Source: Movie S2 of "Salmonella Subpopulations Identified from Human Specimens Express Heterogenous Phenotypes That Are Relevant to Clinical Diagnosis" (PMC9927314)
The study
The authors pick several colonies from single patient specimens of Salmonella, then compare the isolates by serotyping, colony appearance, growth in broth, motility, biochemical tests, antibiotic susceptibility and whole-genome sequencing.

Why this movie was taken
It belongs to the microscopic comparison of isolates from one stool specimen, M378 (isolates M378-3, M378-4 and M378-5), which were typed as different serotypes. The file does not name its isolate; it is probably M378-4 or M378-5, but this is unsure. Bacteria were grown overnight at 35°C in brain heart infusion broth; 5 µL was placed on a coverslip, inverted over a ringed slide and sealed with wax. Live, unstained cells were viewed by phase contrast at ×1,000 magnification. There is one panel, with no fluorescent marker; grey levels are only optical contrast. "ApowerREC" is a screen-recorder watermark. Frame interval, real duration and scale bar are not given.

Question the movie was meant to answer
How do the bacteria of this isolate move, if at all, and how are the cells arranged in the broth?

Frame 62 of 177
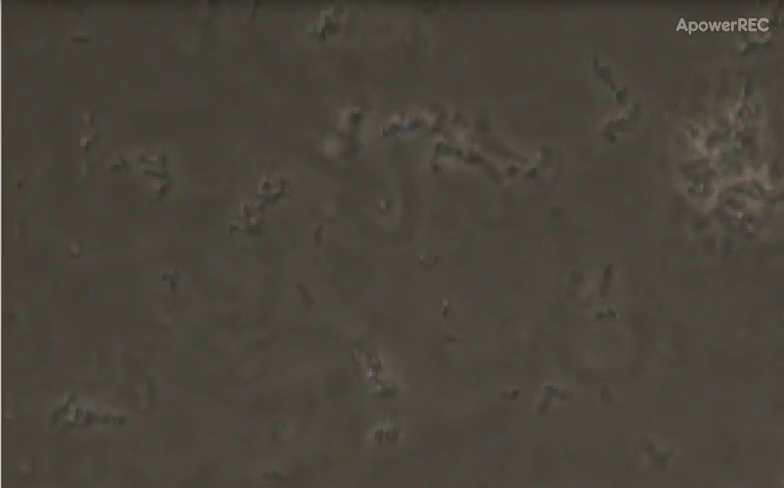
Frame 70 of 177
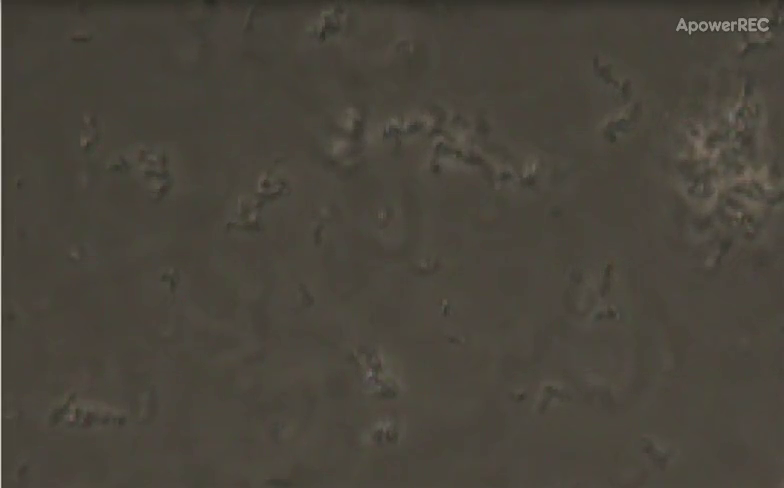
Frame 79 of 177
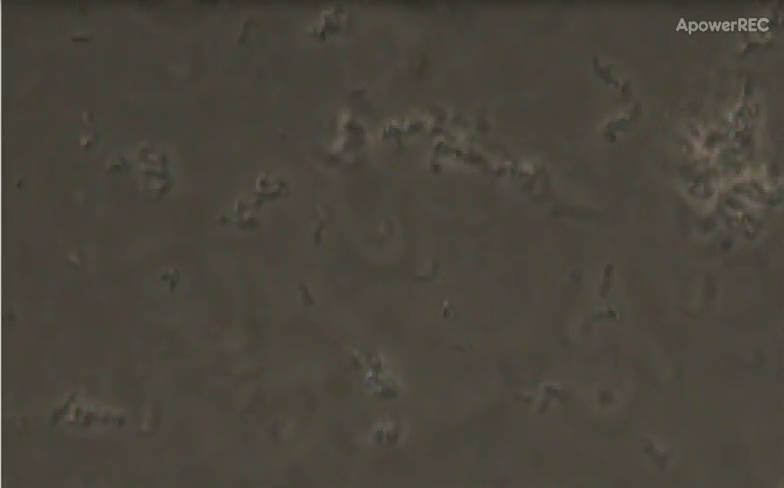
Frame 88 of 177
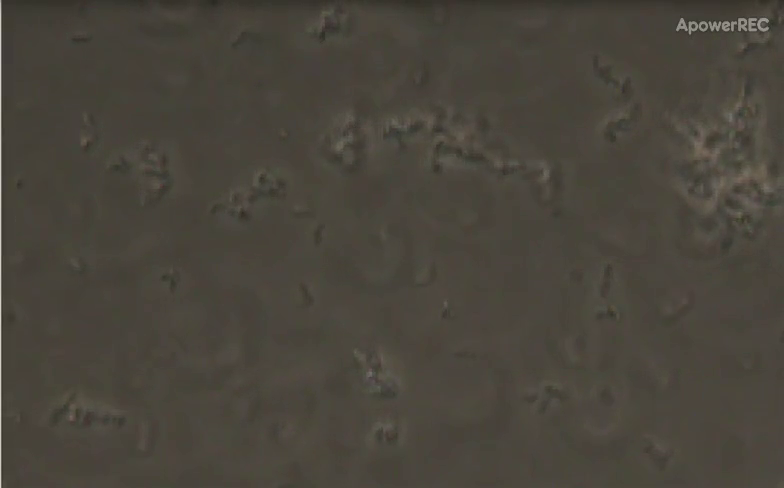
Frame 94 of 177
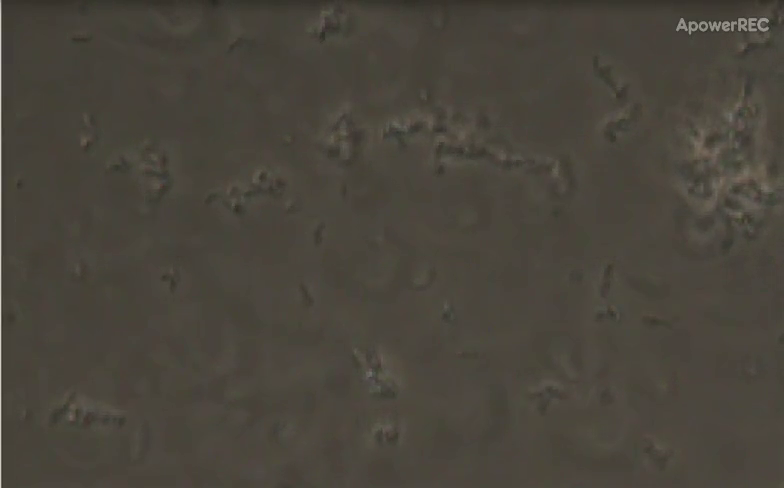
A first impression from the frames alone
The separate 'travellers' may be one cell swimming a single one-handed arc past several clumps. The notes treat as separate the rod that reaches the top of the knobbed cluster (frames 62-81), the cell that leaves its lower margin (92-129) and the rod that emerges beyond the branched group (138-146). Read by eye from the sheets, they join into one path. The heading turns from down and toward the knobbed cluster, to straight down, to down and away, to level, to upward, always in the same sense. The noted advances are all about 0.4-0.6 body lengths per file frame. The hidden stretch behind the cluster, about 5-6 lengths in 11-13 frames, needs the same pace. If this is one cell, the cluster shed nothing, and the cell held its pace past obstacles without an abrupt tumble.

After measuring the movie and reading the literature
One swimmer threads past several bacterial clumps
In a mostly clumped Salmonella culture, what looked like three separate moving cells is very probably one swimmer (1 of the 3 movers checked that reached a clump) that runs straight to a small clump, turns there, and swims a one-sided arc past two more.

First, what failed. The strict claim of one constant-curvature arc is wrong: the cell's approach is straight, a turn of about 70 degrees happens at the knobbed cluster, and a single arc fits all legs badly (15.6 px rms against 5.0 px within the middle leg). A wider claim that these clumps do not hold swimmers also fails: of 3 movers I checked reaching a group, 1 passes and 2 are not seen to leave.

What stands is the identity of one cell. A dark rod enters at the top at frame 62 and reaches the cluster at 81; a rod leaves its lower left at 90-92 and arcs through open fluid to the branch tip at 131; a rod appears beyond the tip at 138 and reaches the bent group at 146. A moving spot continues beyond that group and defocuses by 152.

Crossing the cluster needs 6.5 px/frame, the pace on either side. A dark spot moves down the cluster's left face at frames 83, 84 and 89, ambiguous at 86-88. That path scores above all 118 time-shifted and 33 displaced controls, though I drew it from the same frames. Across the second gap the end of the middle leg predicts the last leg within 7-19 px; known single cells in Movie S1, with gaps cut out, give a median of 8.5 and a 90th percentile of 19 px. The crossing pace there, 4.4 px/frame, is rather low. Exchange of cells at the first cluster remains about one in eight, because the cluster reshapes as the rod leaves.

Cause is untested. The turn coincides with the cluster, but swimmers in S1 turn by 60 degrees or more in 20 of 316 comparable windows, so deflection and a chance tumble cannot be separated in one cell.

The later arc is ordinary. In S1, 13 of 13 tracks turning over 90 degrees and 20 of 24 over 60 curve the same way with similar radius; all smooth tracks together (59 of 98) do not clearly. Near-surface curved tracks are known for Salmonella, explained by wall hydrodynamics, and passing obstacles without slowing is known in E. coli as forward scattering.

The source paper shows this field as M378-4 and says only few motile cells, many clumps. The useful correction is small: this apparent shedding by a clump is better read as a cell passing by.

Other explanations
1. Cluster exchange: one cell docks, another leaves at f90. About 12%. For: the cluster reshapes at f84-95, a dark chevron appears near (345,118) as the rod exits, and 2 other movers in this movie do reach groups and are not seen to leave. Against: pace, partial continuous track.
2. Unrelated free cells crossing by chance. About 3%. For: f86-88 occluded. Against: expected 0.002-0.004 per link window (rough).
3. Strict single constant-curvature arc, obstacles irrelevant. About 5%. For: overall U shape. Against: straight entry, rms 15.6 versus 5.0 px.
4. Passive drift or flow. Under 1%. Against: fixed background, steady speed through a U-turn.
5. Tumble rather than deflection at the cluster (same cell). Open, about 25-30%. For: 70 deg turn; 6% of S1 windows have turns >=60 deg. Against: no detectable pause.

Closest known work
PMC6739365 (opened, passages), nearest: E. coli near glass with cell-sized obstacles; forward scattering keeps speed and direction, tumble-collisions stop the cell. Same: near-surface swimmer passes obstacles at unchanged pace. Differs: chirality falls after scattering there; here a 70 deg turn and stronger curvature follow. What is left as new: one Salmonella cell and clumps of its own culture as obstacles.
PMC3406100 (opened, passages): S. Typhimurium swims near surfaces on right-handed curved tracks and stops at obstacles (45-70% of the stopped cells resume). Same: genus, curved tracks, obstacles. Differs: glass beads and host cells.
PMC4438609 (opened, passages): simulation; handedness set by wall slip. No obstacles.

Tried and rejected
Single arc over all legs, and prediction from A to B: fail. Per-frame versus distinct-frame speed scaling to fix the clock: no difference (CV 0.51 vs 0.49). Handedness over all tracks by quadratic fit: S1 108 to 90, Movie S2 14 to 13, no bias; the S1 bias appears only among strongly turning tracks, a cut chosen after that first test. Automatic linking found fragments of B only, so legs were followed from hand seeds; f84-88, 118, 133, 134 excluded as captured by other objects; f137-138 partly contaminated by the ring at the branch tip. 'Clumps do not hold swimmers', kept in my first draft, is rejected: an elongated pair reaches the branched group at f32-45 and is not seen leaving by f62; a slower out-of-focus body (f34-60) settles as the upper knob of the knobbed cluster.

